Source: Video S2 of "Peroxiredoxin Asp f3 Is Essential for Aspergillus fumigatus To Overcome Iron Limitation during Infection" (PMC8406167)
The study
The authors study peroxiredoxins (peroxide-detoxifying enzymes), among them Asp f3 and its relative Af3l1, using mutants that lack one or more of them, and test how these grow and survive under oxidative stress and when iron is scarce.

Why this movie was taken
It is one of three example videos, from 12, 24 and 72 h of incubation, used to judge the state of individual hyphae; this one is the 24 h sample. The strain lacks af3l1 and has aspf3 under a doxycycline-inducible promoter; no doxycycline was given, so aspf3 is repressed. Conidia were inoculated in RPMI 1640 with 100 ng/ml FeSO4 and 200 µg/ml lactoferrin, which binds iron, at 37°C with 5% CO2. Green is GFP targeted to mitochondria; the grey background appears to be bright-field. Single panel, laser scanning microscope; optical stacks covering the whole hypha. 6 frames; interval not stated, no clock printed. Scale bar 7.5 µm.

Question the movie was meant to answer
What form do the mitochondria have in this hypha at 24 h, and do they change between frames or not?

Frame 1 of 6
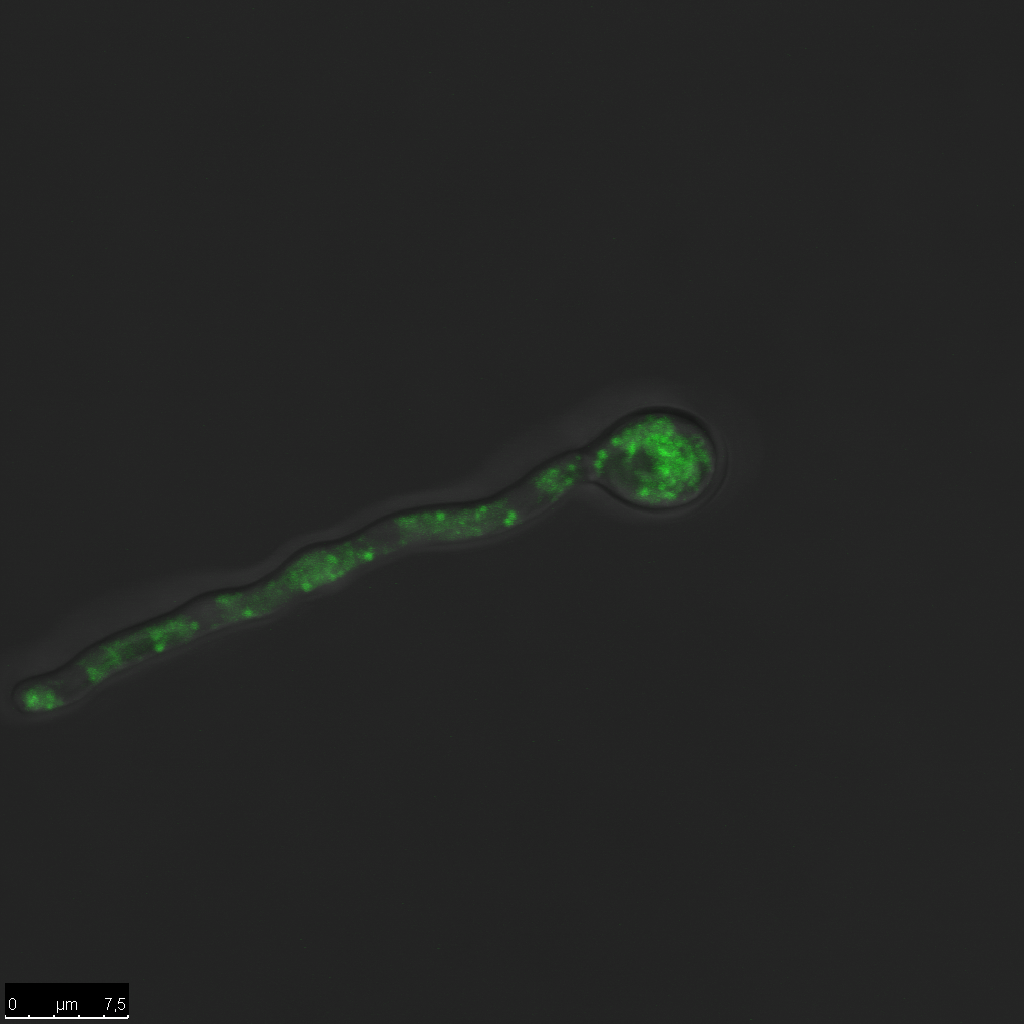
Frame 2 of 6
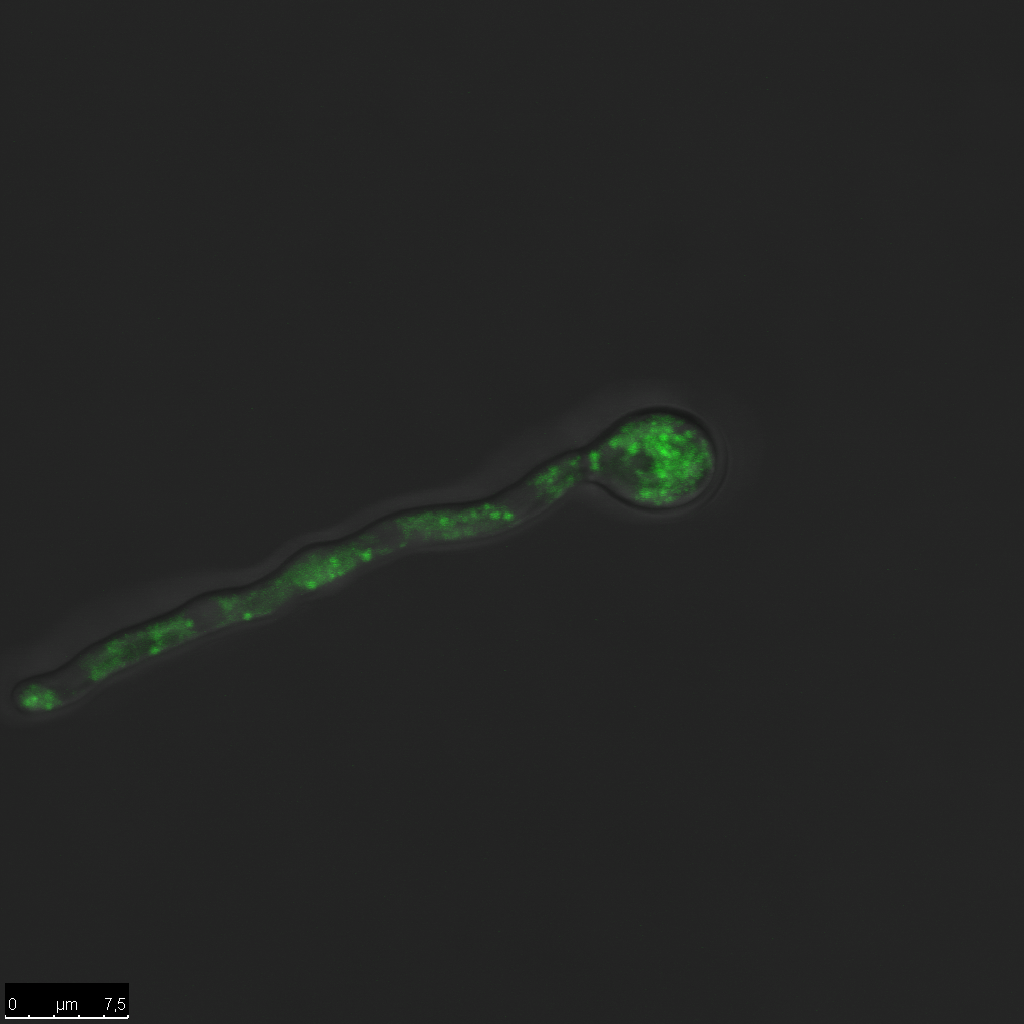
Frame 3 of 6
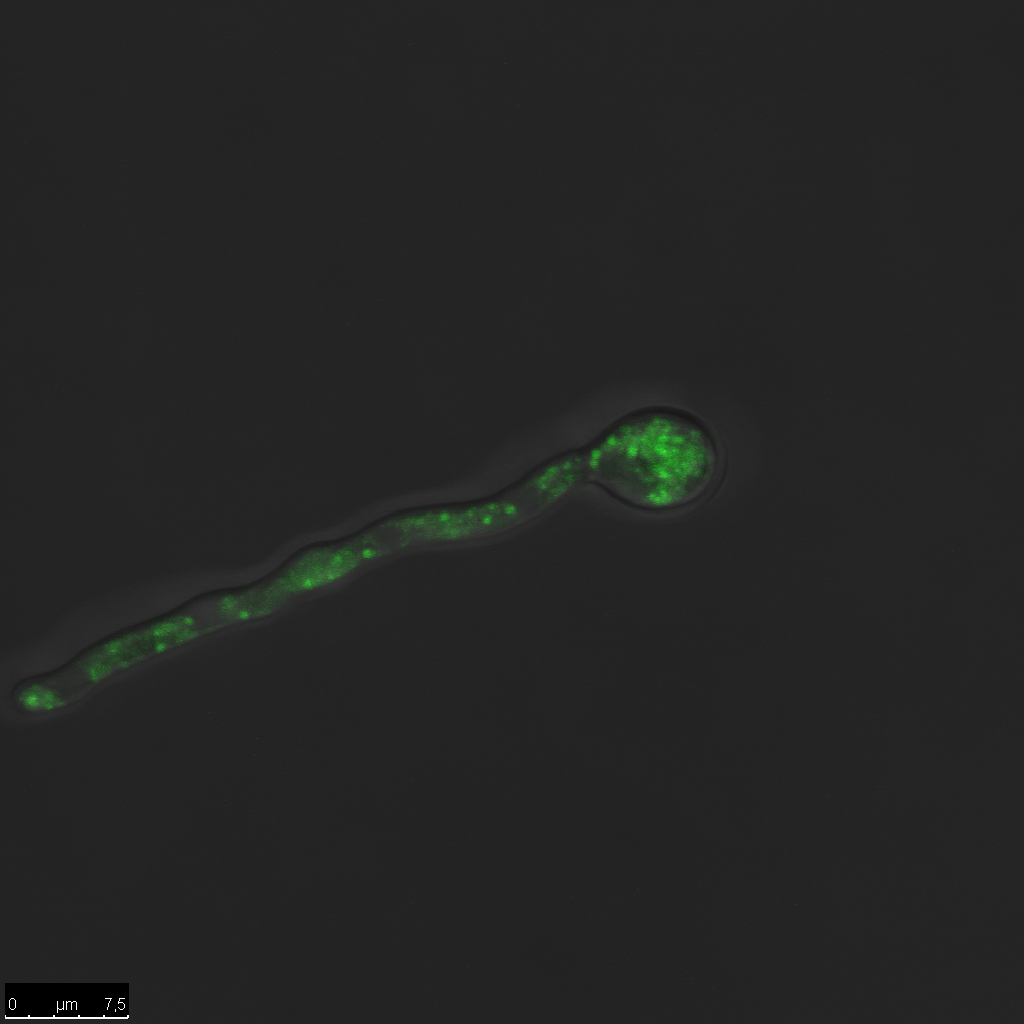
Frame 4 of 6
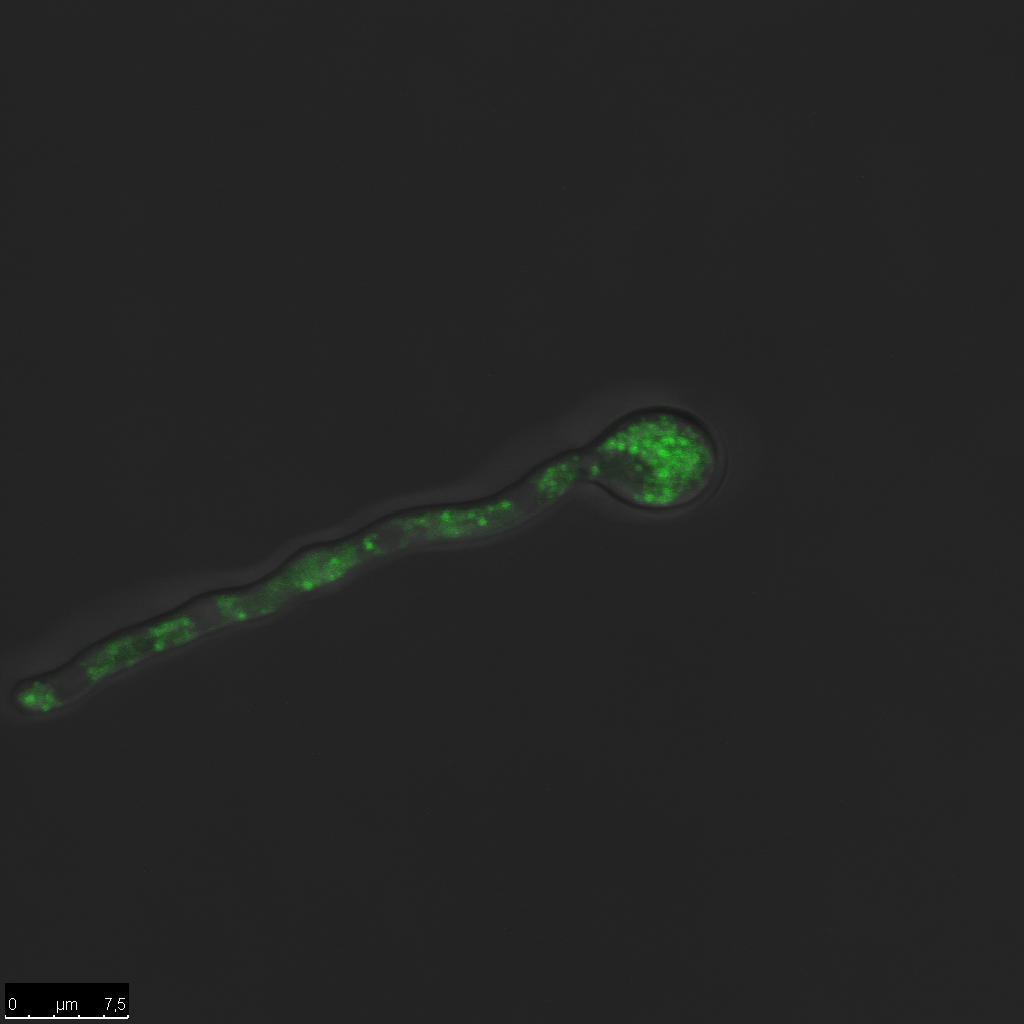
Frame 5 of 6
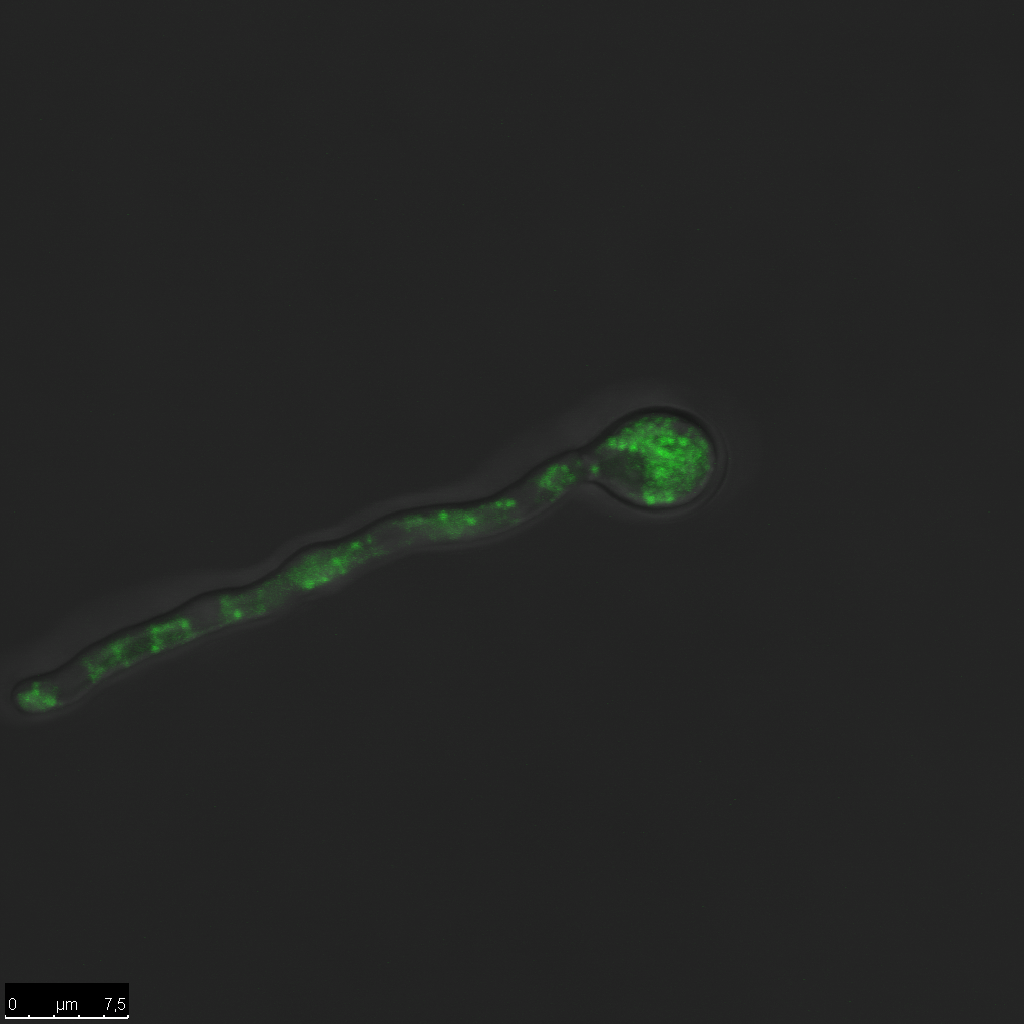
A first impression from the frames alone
Mitochondria are fully fragmented yet still change places. In all six frames the mitochondria are dots or short pieces with no clear tubules, yet individual dots move independently while others stay put. In peroxide-killed hyphae of this mould, fragmentation is reported together with arrested dynamics (PMC5960683, cited in the summary). Here the two are separated. Inference: loss of the network may come before loss of motion, giving a stage that could still be reversible. The frames do not show whether motors, flow or passive jiggling moves the dots, and there is no iron-replete or aspf3-expressing control.

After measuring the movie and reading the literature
Broken-up mitochondria still move in starved mould
In one iron-starved mould germling the mitochondria are mostly dots and short pieces that still change places at 24 hours and are frozen in the same cell at 72 hours, which the source paper already states and counts.

One hypha was filmed at 24 h, and the movies alone support claims about that hypha only. They contain no iron-replete, doxycycline-treated, wild-type or energy-depleted control and state no frame interval. The cause of fragmentation, whether movement needs energy, and whether the state can be reversed are therefore untested.

What is seen is that the mitochondria move. The cell outline drifts by at most 0.7 pixel, and the wall pattern stays at 0.99 correlation with unchanged sharpness, so neither drift nor focus accounts for the change. The fine fluorescence pattern loses similarity from 0.58 between neighbouring frames to 0.22 between first and last. Among well-separated bright dots in the tube, 19 of 40 steps exceed 0.2 um; in the 72 h movie 0 of 33 do. There is no net flow. Against this, many dots are crowded, the median step depends on the detection threshold, and 8-16% of all links in the immobile movie also exceed 0.2 um, which I take to be linking errors.

The 72 h movie shows the same hypha: aligned edges correlate 0.80, and the tip differs by about 0.25 um. Its mitochondrial pattern stays at 0.96 throughout. A different 12 h germling has moving, reticulate mitochondria.

The wording 'fully fragmented' is too strong. Dots and short pieces dominate by eye, but bridges and haze are visible. A simple shape score finds fewer long objects than at 12 h (8% against 16%), but a related area score failed on the 72 h control, so it cannot settle the point.

The reader's contrast with peroxide-killed hyphae is sound: there, fragmentation is reported as non-reversible and joined to arrested dynamics. Yet the separation is the source paper's own result. The caption says 'fragmented, but still dynamic', and Figure 4B plots it: about 60 of 100 hyphae at 12 h, 100 of 100 at 24 and 48 h, and about 73 of 100 without dynamics at 72 h. These are independent samples, so the order is a population result. The legend counts fragmented, moving hyphae as alive.

Reversal is the only open part. Figure 3E shows growth when doxycycline is present, not rescue after arrest. Magnaporthe mitochondria go from thread-like to dot-like and back, so recovery would be an ordinary kind of result. I score the finding low: mostly true, and already printed.

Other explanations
1) Drift, focus change or noise: tested and rejected; wall pattern stays at 0.99 while GFP falls to 0.22, and S3 stays at 0.96; about 0.02. 2) Passive jiggling for most of the motion: not testable here. The frozen S3 cell argues against instrument noise only, because dead cytoplasm may have set; intervals are unstated. Mean axial flow is about zero and MSD grows with lag, both compatible with passive or undirected active motion; about 0.25. 3) Thin tubules linking dots: bridges and haze are seen, and the shape score is not specific; about 0.35 that some dots are linked, 0.1 that the network is largely intact. 4) Age or another nutrient shortage as main cause: no control movie; carbon starvation makes mitochondria punctate in Magnaporthe. Against it, doxycycline restores growth in lactoferrin (Fig. 3E), though mitochondria were not shown there; about 0.2.

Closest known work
Nearest: PMC8406167, the source (opened): same state, same movie, counted in 100 hyphae per time; left over are only frame-to-frame displacement numbers and the untested question of reversal. PMC5960683 (opened): in A. fumigatus killed by peroxide or granulocytes, fragmentation is non-reversible and comes with arrested dynamics; differs as acute killing. PMC6640187 (opened): Magnaporthe mitochondria go from filamentous to punctate and back during infection, and a MoFzo1 mutant grows with punctate mitochondria; no iron, no arrest of motion. PMC7345704 and PMC13343850 (opened by keyword only): no matching result in the passages returned. PMC7264269, PMC6222134, PMC9396130: search listing only, not opened.

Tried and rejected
Drift, bleaching, repeated frames, focus change and chance linking: rejected as explanations. Directional flow: none detected. Dot linking in the crowded conidium: unreliable, as 17% of links in the immobile S3 exceed 0.2 um, so correlation is used there. Shape score: not specific, since S3 scores as high as tubular S1 on area. Comparison of speeds between movies: dropped because intervals are unstated. Searches listed no earlier report in iron-starved A. fumigatus; this is limited to open papers and title/abstract words.

